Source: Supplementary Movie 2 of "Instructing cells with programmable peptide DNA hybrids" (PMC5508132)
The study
The authors build surfaces on which short peptides are held by DNA tethers. Glass is coated with alginate, a DNA strand is attached to it, and a peptide joined to the complementary DNA is added or removed. They test how cultured cells respond to peptides such as RGDS, an integrin-binding sequence from fibronectin.

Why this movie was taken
It is a comparison for films of the same cells on RGDS surfaces. NIH-3T3 mouse embryonic fibroblasts are on alginate-coated glass (label "Alginate") with no RGDS peptide. Single panel, phase contrast, 40x lens, no fluorescent marker; grey levels do not report any molecule. One image every 4 min; the printed clock, read as hours:minutes, runs from 00:30 to 05:50. The caption does not say what time zero is; it is probably plating. The printed scale bar is 10 µm.

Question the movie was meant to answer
How do the shape, contact area and position of fibroblasts behave over several hours on alginate without the peptide?

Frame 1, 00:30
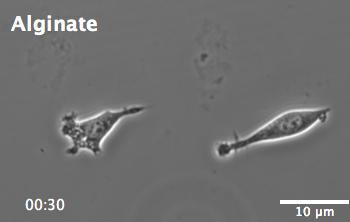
Fibroblasts spread by gripping the surface through integrins, which bind matrix sequences such as RGDS in fibronectin and link them through talin and vinculin to actin. Actin polymerisation pushes the edge out, new adhesions hold it there, and myosin II pulls against them, so contact area depends on whether adhesions form faster than contraction breaks them. Alginate is a hydrated, negatively charged polysaccharide that mammalian integrins do not recognise and that adsorbs little protein. This film therefore asks what the cells can do when the coating itself offers no ligand.

At 00:30 neither fibroblast is a simple sphere, but neither has spread into a broad, flat lamella. One has a compact body with several short, knobbly protrusions on one side and a tapered process opposite. Its neighbour is a spindle, its nucleus and nucleoli visible in the thick middle, with a long process ending in a rounded knob and a fine spike beside it, either a filopodium or a retraction fibre. The bright phase halo along both bodies fits thick cells with steep edges. The elongated shapes suggest a few local anchors, probably serum or cell-secreted fibronectin, or gaps in the coating; a single frame cannot say whether the processes are extending or retracting.

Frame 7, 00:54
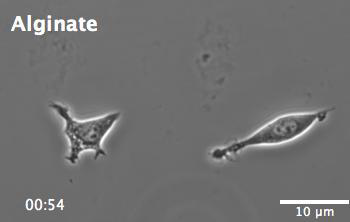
The compact fibroblast is redistributing its few anchors rather than gaining area. Its tapered process retracts first, its tip swelling into a knob by 00:34 and becoming a blunt corner by 00:42. That sequence suggests the distal attachment failed and actomyosin pulled the process in. On the opposite side a spike present at 00:34 persists as a stubby arm, then lengthens mostly between 00:50 and 00:54, so actin-driven extension still works. The edges between its four corners bow inward, as expected when a contractile cortex hangs between discrete adhesions, and no broad lamella forms.

The spindle cell is already crawling. Its knobbed end and its nucleus both move forward past fixed marks on the substrate, each by about 7% of the cell's length in 24 min, while the opposite end moves less, so the cell lengthens slightly. That makes the knob the probable front. Fine spikes around it appear and vanish between 4-min images, which now favours probing filopodia over lasting retraction fibres. Failure to stabilise them fits scarce ligand, though adhesions are not visible here. The printed scale bar would make the nuclei implausibly small, so I give no absolute distances.

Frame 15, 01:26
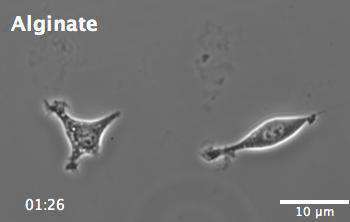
The spindle fibroblast is migrating without flattening. Its knobbed process acts as the front: the knob opens into a small ruffled, spiky fan, and a side arm from the neck reaches out at 01:14, shortens by 01:22 and leaves a frilly stub. The nucleus follows throughout and the opposite tip mostly after 01:10; together they move at least as far as the front, so the cell, if anything, shortens slightly while marks on the substrate stay put. Actin polymerisation probably drives the fan, with myosin II contraction pulling the body and releasing the rear. That requires some traction, so some protrusions must find usable anchors, of unknown origin.

The compact fibroblast goes from four corners to about three. One lower corner shrinks to a stub, mainly after 01:10, while the other lower arm lengthens, the upper arm's tip broadens into ruffles and the tapered corner holds. The deeper concave edge between the upper corners suggests tension between fewer anchors. Neither cell forms a broad lamella.

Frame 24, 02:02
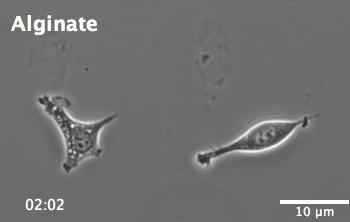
The spindle fibroblast keeps crawling as a narrow, thick cell, and its body advances out of step with its ends. The front fan collapses into a compact knob and the neck's side arm shrinks to stubs by 01:34–01:38, yet the front still gains ground: knob and rear both creep forward through the interval, each by about 7–9% of the cell's length, past fixed substrate marks. The nucleus lags until about 01:40, then catches up, mostly after 01:50. The rear body narrows to a thin stalk carrying a knob and trailing fibre, which also shift forward; probably myosin II is pulling against a rear attachment that slips or peels. Brief spikes on the front and neck still fail to become a lasting lamella.

The compact fibroblast regains a fourth corner: the shrunken lower stub re-extends to a dark tip, while the upper ruffling arm lengthens outward and the tapered arm thins. Its nucleus shifts away from that tapered arm, suggesting a changed balance of pull among few anchors. Both cells can thus move locally without broad spreading.

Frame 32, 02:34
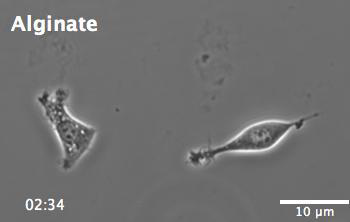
The compact fibroblast now polarises: it forks at the upper arm while giving up anchors on the opposite side. The ruffle beside that arm consolidates into a second stubby lobe by 02:14, and both lobes last to 02:34 while changing shape, so actin-driven protrusion seems to have found usable hold there. The re-extended lower stub fades from 02:06 and is absorbed into a straightening edge. The tapered arm holds until 02:22, then shortens to a blunt corner by 02:30, probably because its tip detached under myosin II tension. The nucleus drifts toward the forked end throughout, faster after the arm lets go, while the lower tip stays put. The cell moves but its footprint shrinks.

The spindle fibroblast creeps on, its front reopening into a spiky cluster. Its rear knob advances, while the visible tip of the trailing fibre moves away from the cell until about 02:22, so the fibre roughly doubles in length, and then slips back by 02:34. A retraction fibre that is merely pinned would not reach outward. Either the rear extends actin along its old track, or cytoplasm refills a strand too thin to see; the late slip suggests its hold is weakening.

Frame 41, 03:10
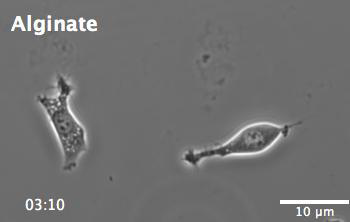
The spindle fibroblast moves mainly by releasing its rear. The trailing fibre, already slipping, gives way: its tip jumps toward the cell by about an eighth of the cell's length between 02:38 and 02:46, then only creeps, while the rear knob keeps advancing, mostly by 02:54. This is stick-slip, probably myosin II tension exceeding a weak attachment that then catches again. The front gains only slightly, mostly by 02:54, and then stalls, so the nucleus moves forward modestly and the cell shortens by about a tenth. Spikes come and go along the thickening neck without making a lamella.

The compact fibroblast invests in one branch of its fork. The lobe nearer the former tapered arm elongates, becoming a longer, spiky, pointed process, while its sister lobe stays short. From 02:38 to 02:50 a side process reaches out of the straightened edge, near where the old lower stub had stood, and then withdraws, another failed anchor. The corner left by the lost arm rounds off. The lower tip's dark foot fades at 02:58 and is gone at 03:02, then new feet form by 03:10, so even this hold is renewed rather than fixed. The body becomes a narrower band stretched between opposite ends, still without net spreading.

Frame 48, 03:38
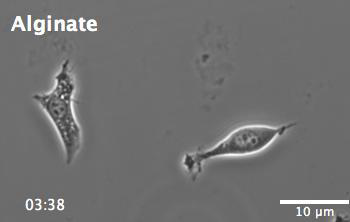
The compact fibroblast converts its long branch from a probe into its leading end. Cytoplasm follows the protrusion: the narrow neck thickens and phase-bright granules (probably vesicles or lipid droplets) fill it, clearly by 03:26, while the nucleus advances toward the fork. The branch tip gains little until about 03:30, then extends a thin spike, mostly between 03:34 and 03:38. The sister lobe narrows into a pointed arm, so it probably still bears tension. The lower tip loses its re-formed foot, tapers and creeps forward, mainly after 03:26. This looks like a rear attachment yielding to myosin II pull while the front grips, giving directional movement but a slimmer body.

The spindle fibroblast's front is still stalled. Spikes turn over around the knob and neck, leaving a frayed cluster with a side arm by 03:38. Its nucleus and rear edge forward, shortening the neck; without a new front hold, contraction mostly compacts the cell.

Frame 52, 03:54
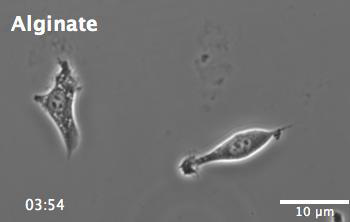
The spindle fibroblast breaks its stall by reorganising its front. The side arm folds away by 03:46 and the frayed cluster gathers into a rounded, spiky cap by 03:50; the tip gains a little ground as that cap forms, then pauses. The nucleus moves forward throughout and further than either end, while the neck thickens and fills with granular cytoplasm. This suggests myosin II contraction drives the body toward a front that now holds better. The rear knob and its fibre follow by a smaller step, so the rear attachment is still yielding.

The compact fibroblast consolidates its leading spike. The thin spike bends and shortens at 03:42, but the thick, dark end of the branch then extends into the same ground, filling it by 03:46–03:50 and blunting by 03:54. The outermost reach hardly changes, yet a hair-thin probe has become a solid process, so this site probably offered some hold. A new ruffled stub on the branch's outer flank, from 03:42, persists, while the sister arm briefly lengthens and retracts. Nucleus and lower tip keep moving forward, the tip thinning to a tail at 03:50, so the cell shortens slightly.

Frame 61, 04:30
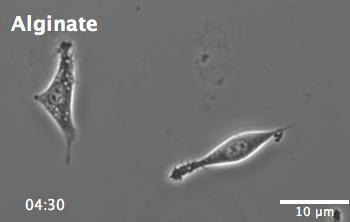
Both fibroblasts now lengthen because their fronts gain ground while their rears hold, the reverse of the last interval. The spindle cell's front gains about a tenth of the cell's length, mostly after 04:06, remodelling from a rounded cap into a cluster of sideways spikes, then a compact knob and, by 04:30, a longer, spiky process. Long, thin spikes appear on its neck at 04:18 and are gone at 04:22, probably filopodia that found no hold. The rear knob and fibre tip stay put and the nucleus moves forward only slightly, so the front is outrunning the body.

The compact fibroblast's blunt branch tip resumes growing, mostly before 04:06, first as a slender extension, then as a thicker, ruffled end that pulls back slightly after 04:18. Granules fill the branch, the nucleus follows modestly and the flank stub is absorbed. The sister arm's tip holds. The lower tip retracts until 04:06, then lengthens into a thin tail, so rearward protrusion, not just passive stretching, may contribute. Both cells gain length, but neither forms a broad lamella.

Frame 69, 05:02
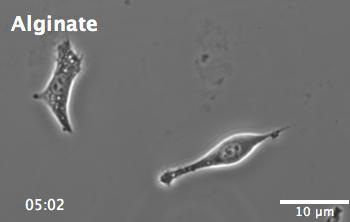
The compact fibroblast trades length for a broader front. Its branch tip barely advances, but the flank beside it swells from about 04:42 and throws out long, fine spikes at 04:46–04:50. Granular cytoplasm then fills a two-cornered front that is wider but still well short of a broad lamella. The nucleus moves forward with it. The lower tail stays long until 04:54, shortens a little by 04:58, then snaps in to a blunt end by 05:02, losing about a fifth of the cell's length in one 4-min step. That abrupt recoil suggests myosin II tension finally broke the rear attachment, so last interval's tail extension gave no durable hold. At the sister arm, a thin spike at 04:50 thickens into a knob-tipped stalk as the body shifts away, implying a small anchor that holds for now.

The spindle fibroblast's front advances steadily while its nucleus and rear follow less, so the neck stretches and thins behind a rounded knob. Neck and front spikes appear at 04:34 and 04:50, then largely vanish. The hanging rear knob shrinks toward the cell axis after 04:50, probably being reabsorbed, while the fibre slips only slightly.

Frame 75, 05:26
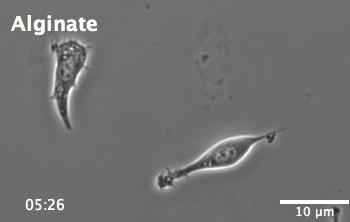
The compact fibroblast resolves its competing arms into one front and one tail. The sister arm's knob-tipped stalk is gone by 05:06, leaving a corner that shrinks to a small spike. Its quick loss suggests the attachment gave way under myosin II tension. The front then rounds from two corners into a broader, granule-filled cap with a hooked corner from 05:10. Fine spikes burst from it at 05:22 and have mostly shortened or vanished by 05:26, as probing filopodia would. The nucleus advances well into the cap while the front margin gains almost nothing and the tail tip creeps only slightly, so contents are shifting forward more than the footprint is. The cap is still no thin, broad lamella.

The spindle fibroblast slows at both ends: front and rear knob each advance by only about 3–5% of the cell's length, with neck spikes turning over into a frayed cluster. Its nucleus gains more than the front, mostly after 05:14. The rear knob flattens until 05:14, then bulges out again, so my reabsorption reading does not hold.

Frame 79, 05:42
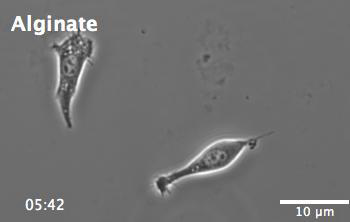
The spindle fibroblast moves by releasing its rear again, as it did before 03:10. The rear knob starts to move by 05:34, jumps toward the cell between 05:34 and 05:38 and creeps on more slowly; the fibre tip slips with it, mostly in the same 4 min, and then nearly stops. The nucleus follows mostly after 05:34. The rear gains nearly a fifth of the cell's length and the front only about 3%, so the cell shortens. This again fits stick-slip, with myosin II tension probably overcoming a weak rear attachment while the front holds. The frayed front gathers into a compact knob by 05:30 and flares into a small spiky fan by 05:42. Long neck spikes at 05:34 are gone by 05:38, too brief to have formed lasting anchors.

The compact fibroblast's stalled cap now advances gradually, becoming more angular, with a peaked leading edge between a pointed corner and a ruffled, spiky lobe. The nucleus moves forward a little while the tail tip holds, so the cell lengthens slightly. Protrusion evidently gains some hold, but the front remains granular and compact rather than a broad, thin lamella.

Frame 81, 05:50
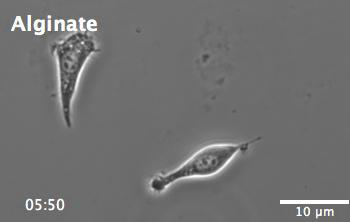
The spindle fibroblast keeps releasing its rear: the fibre tip slips again, mostly by 05:46, farther than the rear knob, so the fibre shortens. The hold reported after 05:38 was therefore brief, as expected of a weak attachment under myosin II tension. Rear knob and nucleus move forward by similar amounts, the nucleus through both steps. The front gains less, as its fan folds into a compact knob, so the cell shortens.

The compact fibroblast widens its front without clearly advancing it. The peaked edge rounds into a cap, and a pointed spike extends from the far corner after 05:46. The tail tip holds while the lower flank's bulge smooths away, leaving a tapered wedge, probably tensed between front and tail.

Over the whole film, both cells stayed thick and crawled on few, changing anchors without forming a broad lamella. Scarce ligand could explain this, but only the RGDS films can test it.

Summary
Fibroblasts crawl when actin polymerisation extends protrusions, adhesions hold them, and myosin II pulls the body forward and the rear loose. Mammalian cells adhere poorly to plain alginate (PMC7074849, PMC9774270), so traction here probably depends on sparse adsorbed or cell-secreted matrix; the movie shows neither molecules nor adhesions.

The spindle fibroblast kept one axis and one front from 00:30 to 05:50. Its knob repeatedly opened into spiky fans and closed again, while its rear held and slipped, most clearly around 02:38–02:46 and 05:30–05:46. Its nucleus advanced by about four fifths of a cell length. The cell was longest around 05:00 and, after the last rear release, ended about a tenth shorter than it began.

The compact fibroblast had four corners at 00:54, about three at 01:26 and four again by 02:02. It lost its tapered arm by 02:30, made one branch its leading end by 03:38, snapped its tail in at 05:02, lost its sister arm soon after, and ended as a wedge with a wide front and narrow tail. Neither cell made a broad, thin lamella.

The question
On alginate without peptide, these two fibroblasts remained thick and narrow or angular, with bright halos and concave edges. They changed shape continually and were not stationary: both travelled most of a cell length. The frames at 00:30, 02:02, 03:38, 05:02 and 05:50 show this.

The movie answers clearly for shape and position in these two cells, but only partly for contact area. Phase contrast shows the projected outline, not the attached membrane; that outline, halo included, stayed within roughly a tenth of its mean in sampled frames. In the companion RGDS film with the same lens, several cells flatten, lose their halo and end clearly larger, though one stays narrow. That agrees with a role for the peptide, but a handful of cells from separate films with different starting states cannot prove it.

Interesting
1. Both cells migrate without broad spreading, and this may not be typical. In the paper's 20x alginate film most cells were still round at 01:09, and four isolated ones that spread by 02:29 hardly moved until 05:51. The cells here may have found serum or self-made fibronectin, gaps in the coating, or weak non-integrin adhesion. The migration is certain, its source unknown. Compare serum-free medium, fibronectin staining, fibronectin knockdown and integrin-blocking antibodies, and image paxillin by TIRF.

2. The spindle's rear moves in steps. Its fibre tip alternately holds and slips, and before the first large slip it briefly reached outward, away from the cell (02:02–02:22). Rear release could limit its speed at those times. I am confident of the steps, moderately of the mechanism. Use faster imaging with traction force microscopy on soft alginate-coated gels, and graded blebbistatin.

3. The two cells differ in polarity: one keeps its front, while the other tries several arms before settling on one around 03:38. Cell shape, local anchors or cell-cycle stage could explain this. The difference is clear, but two cells cannot establish two behavioural types. Track many cells with Rac and RhoA sensors and a cell-cycle reporter, and place anchors by micropatterning.

